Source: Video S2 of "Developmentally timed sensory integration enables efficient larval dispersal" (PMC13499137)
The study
The authors film planula larvae of the anemone Nematostella vectensis at several ages between 48 and 120 hours postfertilization (hpf), and compare swimming, body shape, cilia and the nervous system.

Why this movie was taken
It illustrates how body size and shape were measured in freely swimming larvae. Larvae aged 96 hpf, with no drug treatment mentioned, swim in a shallow chamber of artificial sea water at room temperature under a 2x objective. This is a processed (median-filtered, binary) version of Video S1: white shapes on black are the thresholded larvae. The red lines appear to be outlines from the Fiji 'Analyze particles' tool, apparently accumulated from all frames and shown throughout, so they are not a fluorescent marker. Recordings in this assay were 15 s at 25 frames per second. No scale bar or clock is visible.

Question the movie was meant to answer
How do individual larvae move, and does the outline of the body change while they swim?

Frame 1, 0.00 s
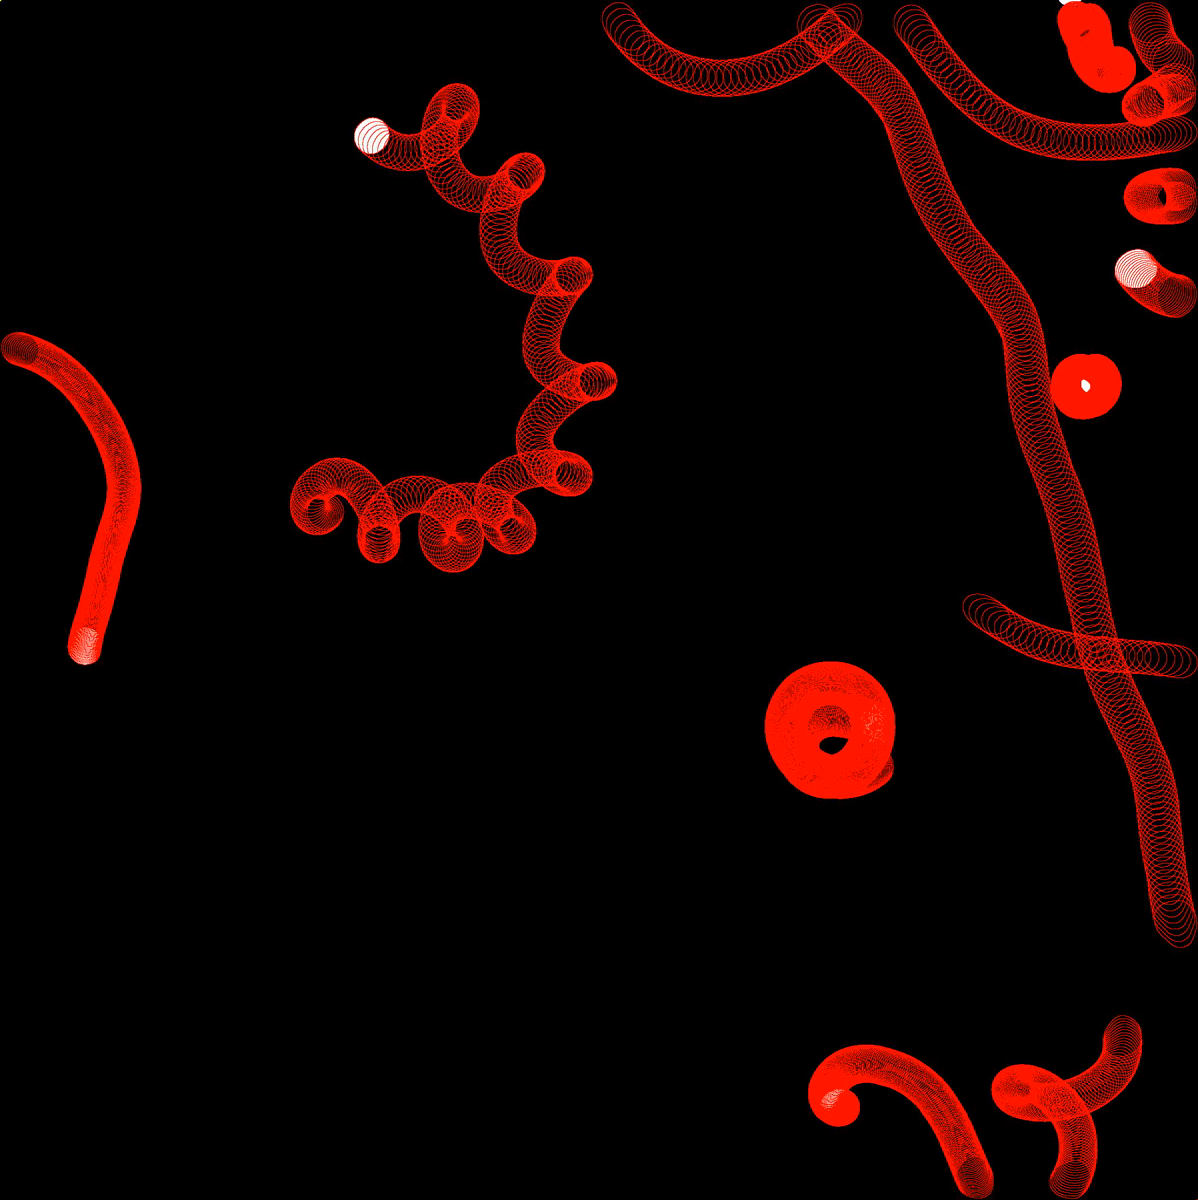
Each planula is a free-swimming larva with two cell layers, an outer ectoderm and an inner endoderm, separated by mesoglea. In *Nematostella*, ectodermal cells typically bear one motile cilium each; their combined beating drives the larva, usually with the aboral apical tuft leading, while the body spins about its long axis. By 96 hpf a nerve net and developing epitheliomuscular cells are also present. Cilia can therefore supply thrust while muscle could bend or shorten the body and so redirect that thrust. The experiment asks whether body outline changes as larvae swim.

At the start, only some larvae are in the field, as compact, round to slightly oval silhouettes; one frame cannot show whether any is contracting. The outlines accumulated from the whole recording already reveal that these untreated siblings move very differently: one larva will follow a repeatedly looping path, others trace gentle arcs, one circles within a tight ring, and one barely leaves its place. If every frame was outlined, wider spacing means faster travel, so the long-path swimmers outpace the larva on the far left. Looping probably reflects uneven thrust or an asymmetric body. A changing outline could mean muscle contraction, but also an elongated larva tilting or rolling relative to the viewing plane.

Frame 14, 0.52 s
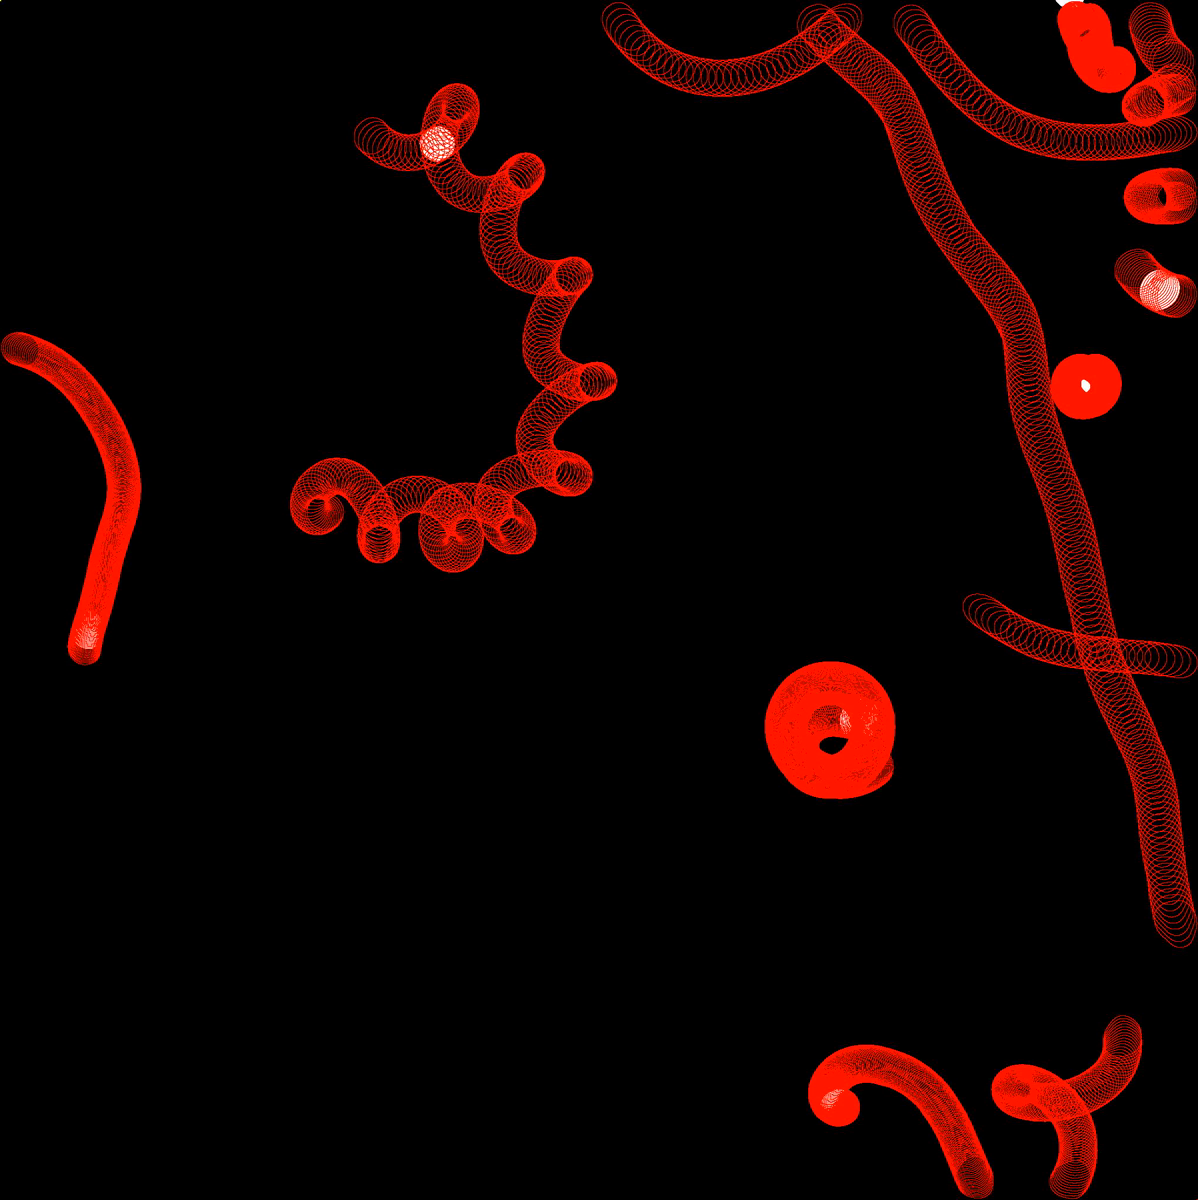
The larvae that are travelling glide on steady thrust, with no pause or jerk, as expected from many continuously beating ectodermal cilia; individual beats cannot be seen here. The looping swimmer covers nearly two body widths in half a second, while its far-left sibling advances only about half of one. The larva near the right edge covers a little under one width, and the circling larva shifts about 0.4 width along its ring. The nearly stationary larva and the one tucked in the lower-right hook creep by a tenth of a width or less, so thrust, or its conversion into travel, already differs more than tenfold among siblings.

The looping swimmer also bends its course smoothly through a shallow arc while its silhouette stays nearly round. This turn therefore needs no visible bending or shortening of the body, and uneven ciliary thrust combined with spinning, giving a helical path seen in projection, is a likely cause. Small contractions, or shape changes along the viewing axis, would be missed.

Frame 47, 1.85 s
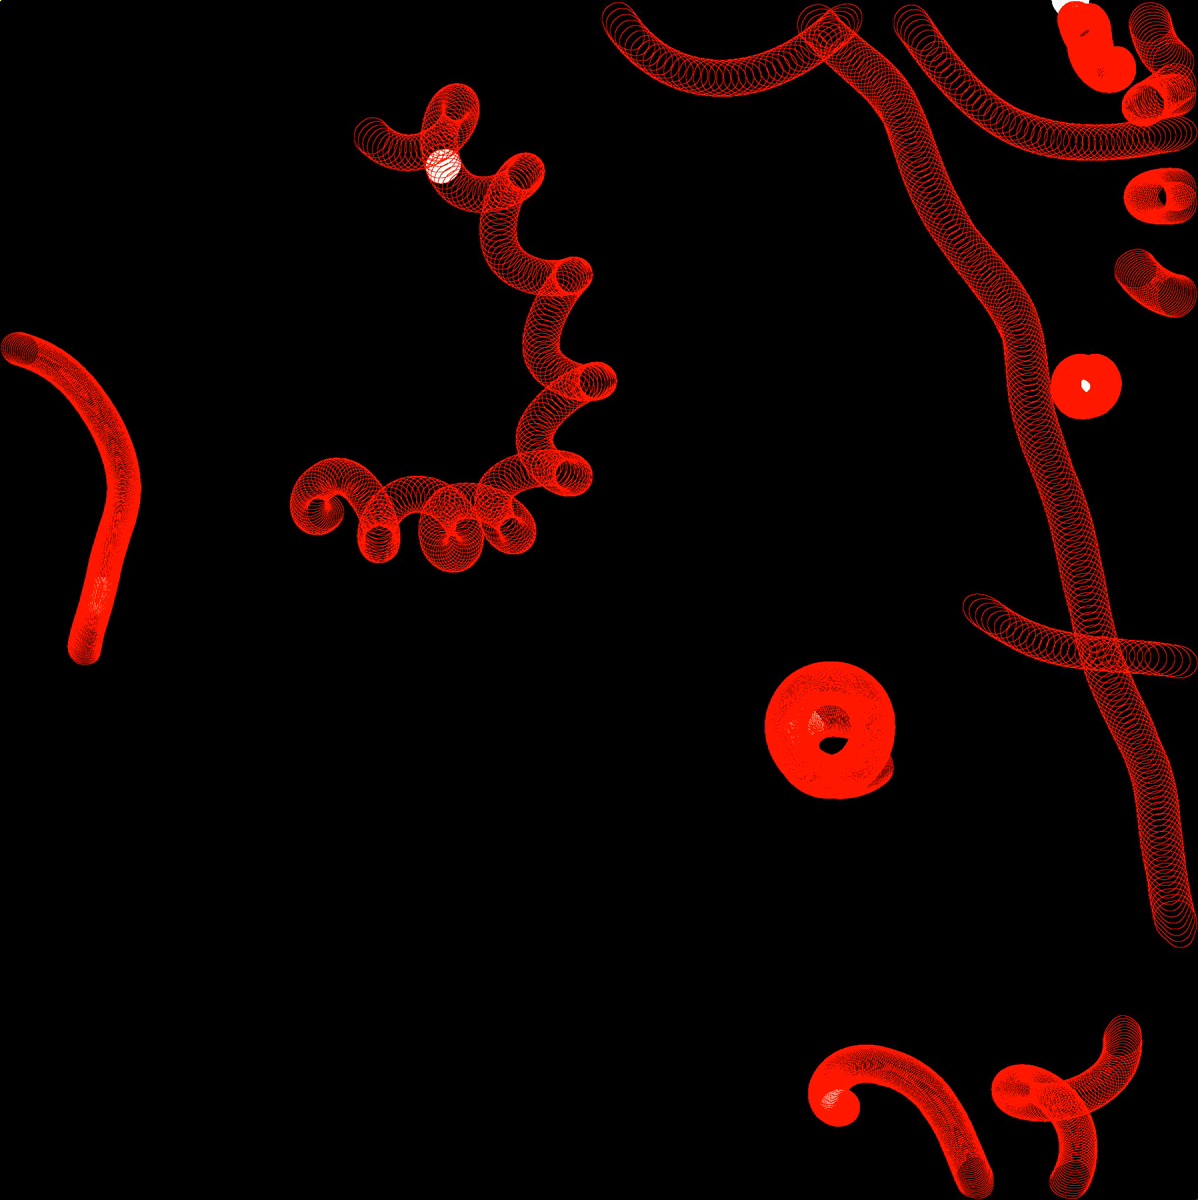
The looping swimmer completes one tight turn. It slows sharply near the apex, at about 1.1 s, to about a quarter body width in roughly a quarter second, then doubles back and speeds up to about a full width in the last quarter second. Most of that travel cancels, leaving well under one width of net progress. Its outline changes in step: in the unprocessed recording of the same swim it is largest and roundest at the apex, then shrinks by about 7% in area as it leaves, becoming about a tenth shorter along its path than across it. A squat body that points briefly along the viewing axis and then tips back would look and slow like this, as a helix from steady cilia predicts. A dip in ciliary thrust alone would not reshape the outline, although a rhythmic contraction could.

The circling larva covers a little over a third of a lap, suggesting a persistent turning bias, probably from asymmetric thrust or body form. The far-left sibling glides just over one width. The near-stationary larva creeps about a quarter of a width, so it is not fully still. The right-edge swimmer leaves the field, so its shrinking outline is cropping, not contraction.

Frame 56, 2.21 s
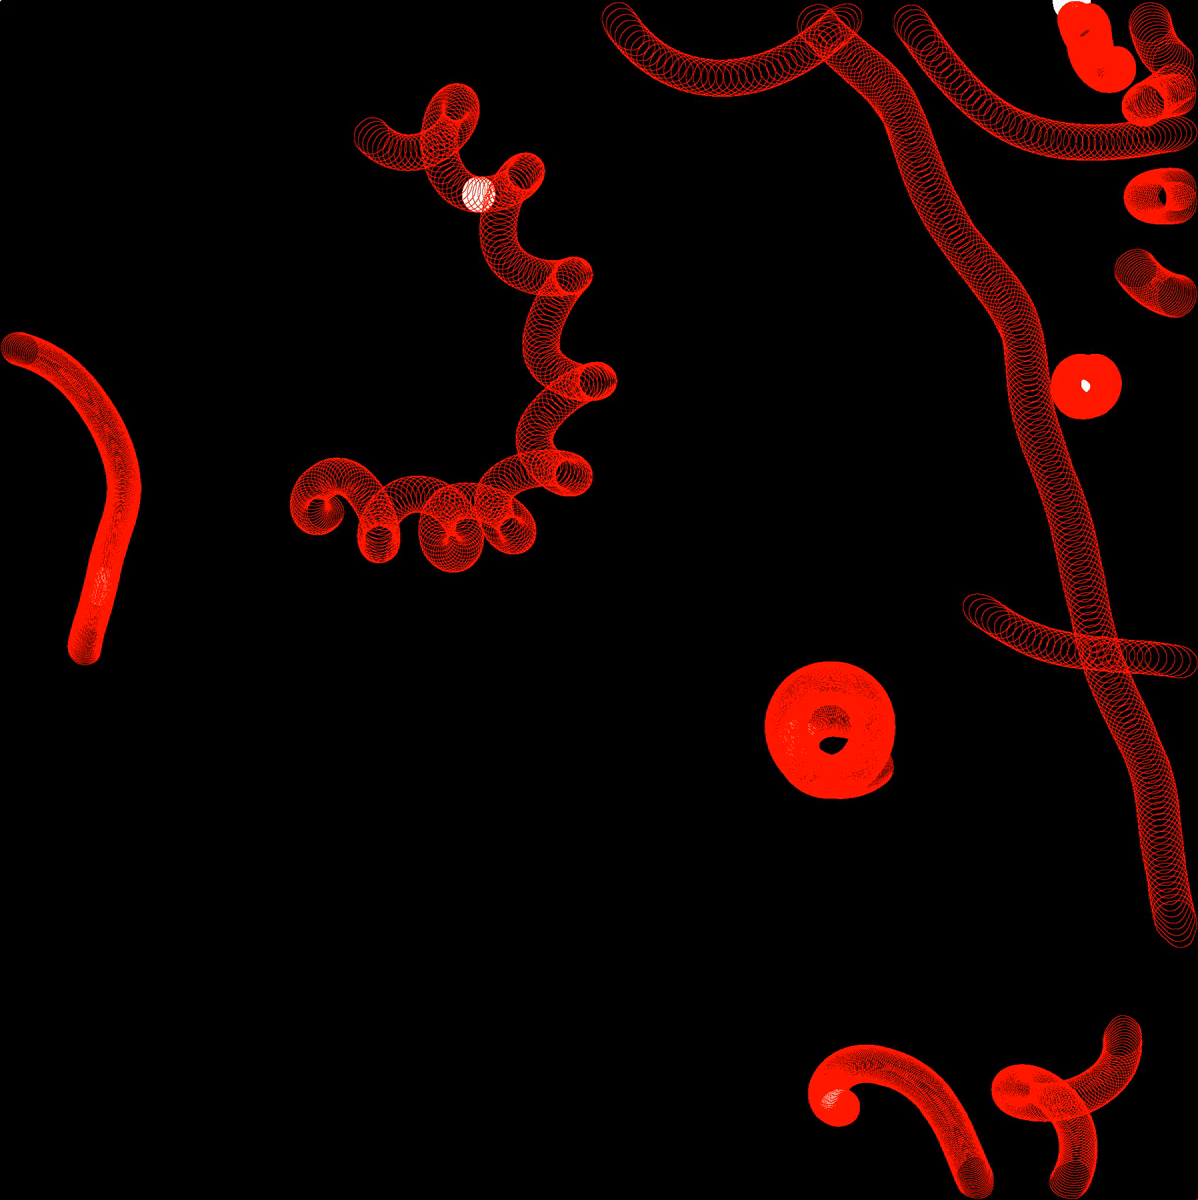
The looping swimmer is on the travelling leg of its next turn. Over 0.36 s it covers about 1.3 body widths at a nearly even pace, so the slowdown at the apex was brief and most of the loop is swum at close to constant projected speed. Its heading meanwhile swings smoothly by roughly 45°, toward the next tight apex. An even speed with a steadily rotating heading fits continuous ciliary thrust pushing a spinning, slightly asymmetric larva along a helix. Throughout this leg its body is about a tenth shorter along the direction of travel than across it, unlike the nearly circular outline at the apex, which suggests that the animal is squat and that the apex turns its end toward the viewer.

The far-left sibling advances only about a quarter width, close to its earlier pace, a steady slow glide rather than a pause. The circling larva shifts about a third of a width along its ring, and its slightly oval body is starting to round in the unprocessed recording; dense outlines hide this here. The near-stationary larva creeps too little to see over this interval.

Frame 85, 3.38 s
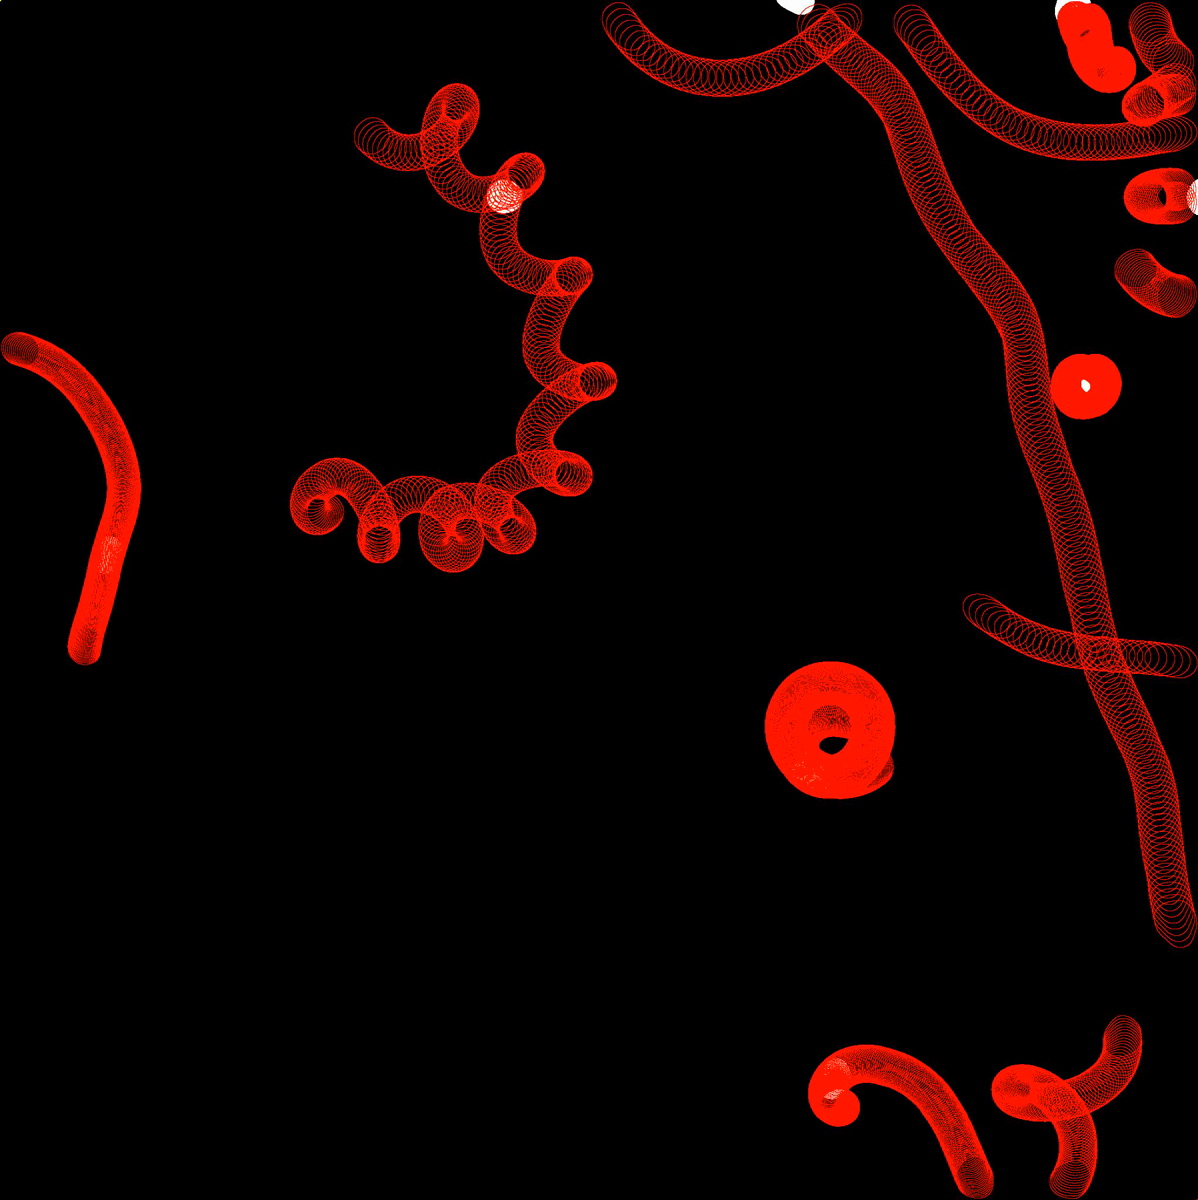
The circling larva changes shape as it settles into its ring. Its outline rounds from about 1.1 times longer than wide to nearly circular, gaining several per cent in area, while its speed eases below 0.8 width per second; this is clear only in the unprocessed recording, because outlines cover it here. Before this its body was shortest roughly along its heading, so tipping toward the viewing axis would explain both the rounder outline and the slower travel. A change in body length by muscle remains possible.

The looping swimmer passes its second apex near 2.9 s much as it did the first, again largest and roundest where it is slowest, so the loop is a recurring cycle rather than a one-off avoidance turn. By 3.38 s it has doubled back, ending under one width from where it began.

The lower-right larva, nearly still at first, is now leaving its hook, roughly tripling its speed to about 0.8 width per second; stronger net thrust or release from a surface could do this. The far-left sibling glides about one width in 1.2 s at its slow pace, and the near-stationary one only creeps. Other larvae are partly visible at the upper and right borders; their cut-off outlines say nothing about contraction.

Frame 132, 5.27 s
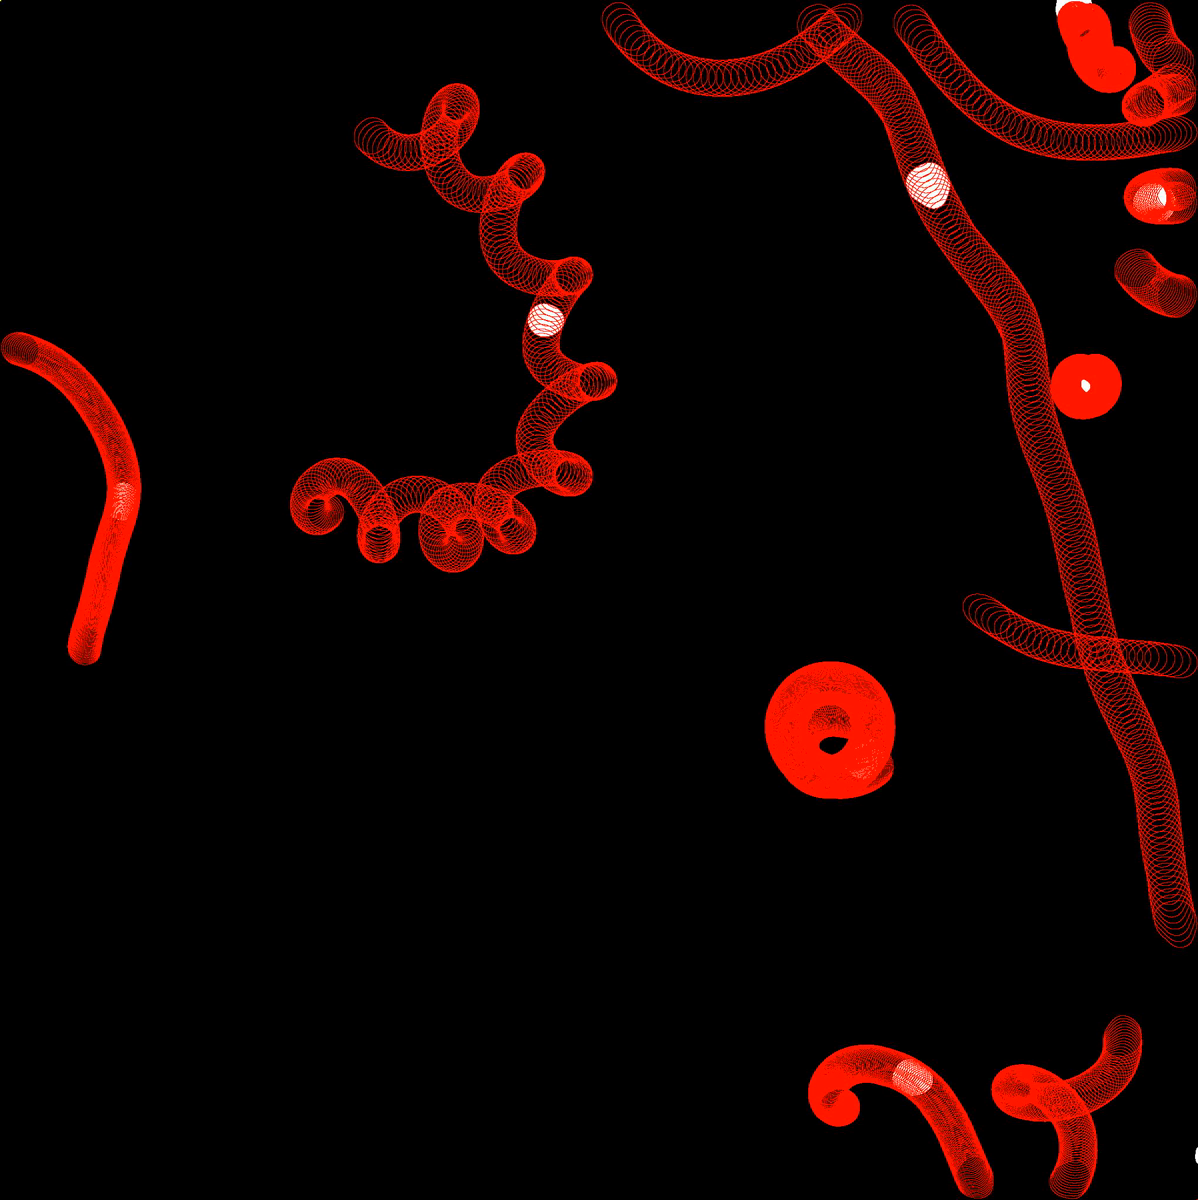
Similar swimming speeds are producing very different paths, so these siblings probably differ in steering as well as thrust. A larva enters from the upper border and glides along a gently bending course, its projected speed varying smoothly between about 2.5 and 3.5 body widths per second, with its slightly tapered end in front. Between turns the looping swimmer covers a similar absolute distance per second, but its third apex holds it almost in place from about 4.3 to 4.9 s before it doubles back, so its net progress is only a little over half as fast. The turns recur roughly every 1.7 s, and at each the outline swells and rounds, which fits a regular helical path that tips a squat body toward the viewer better than it fits a dip in thrust alone.

The lower-right larva moves out of its tight hook into a broad arc and nearly doubles its speed, to about 1.5 widths per second. Its turning loosens as its propulsion rises, perhaps through altered ciliary balance or body tilt, and its outline keeps nearly the same proportions. The far-left larva keeps gliding slowly, and the near-stationary one creeps about a quarter width along a small arc.

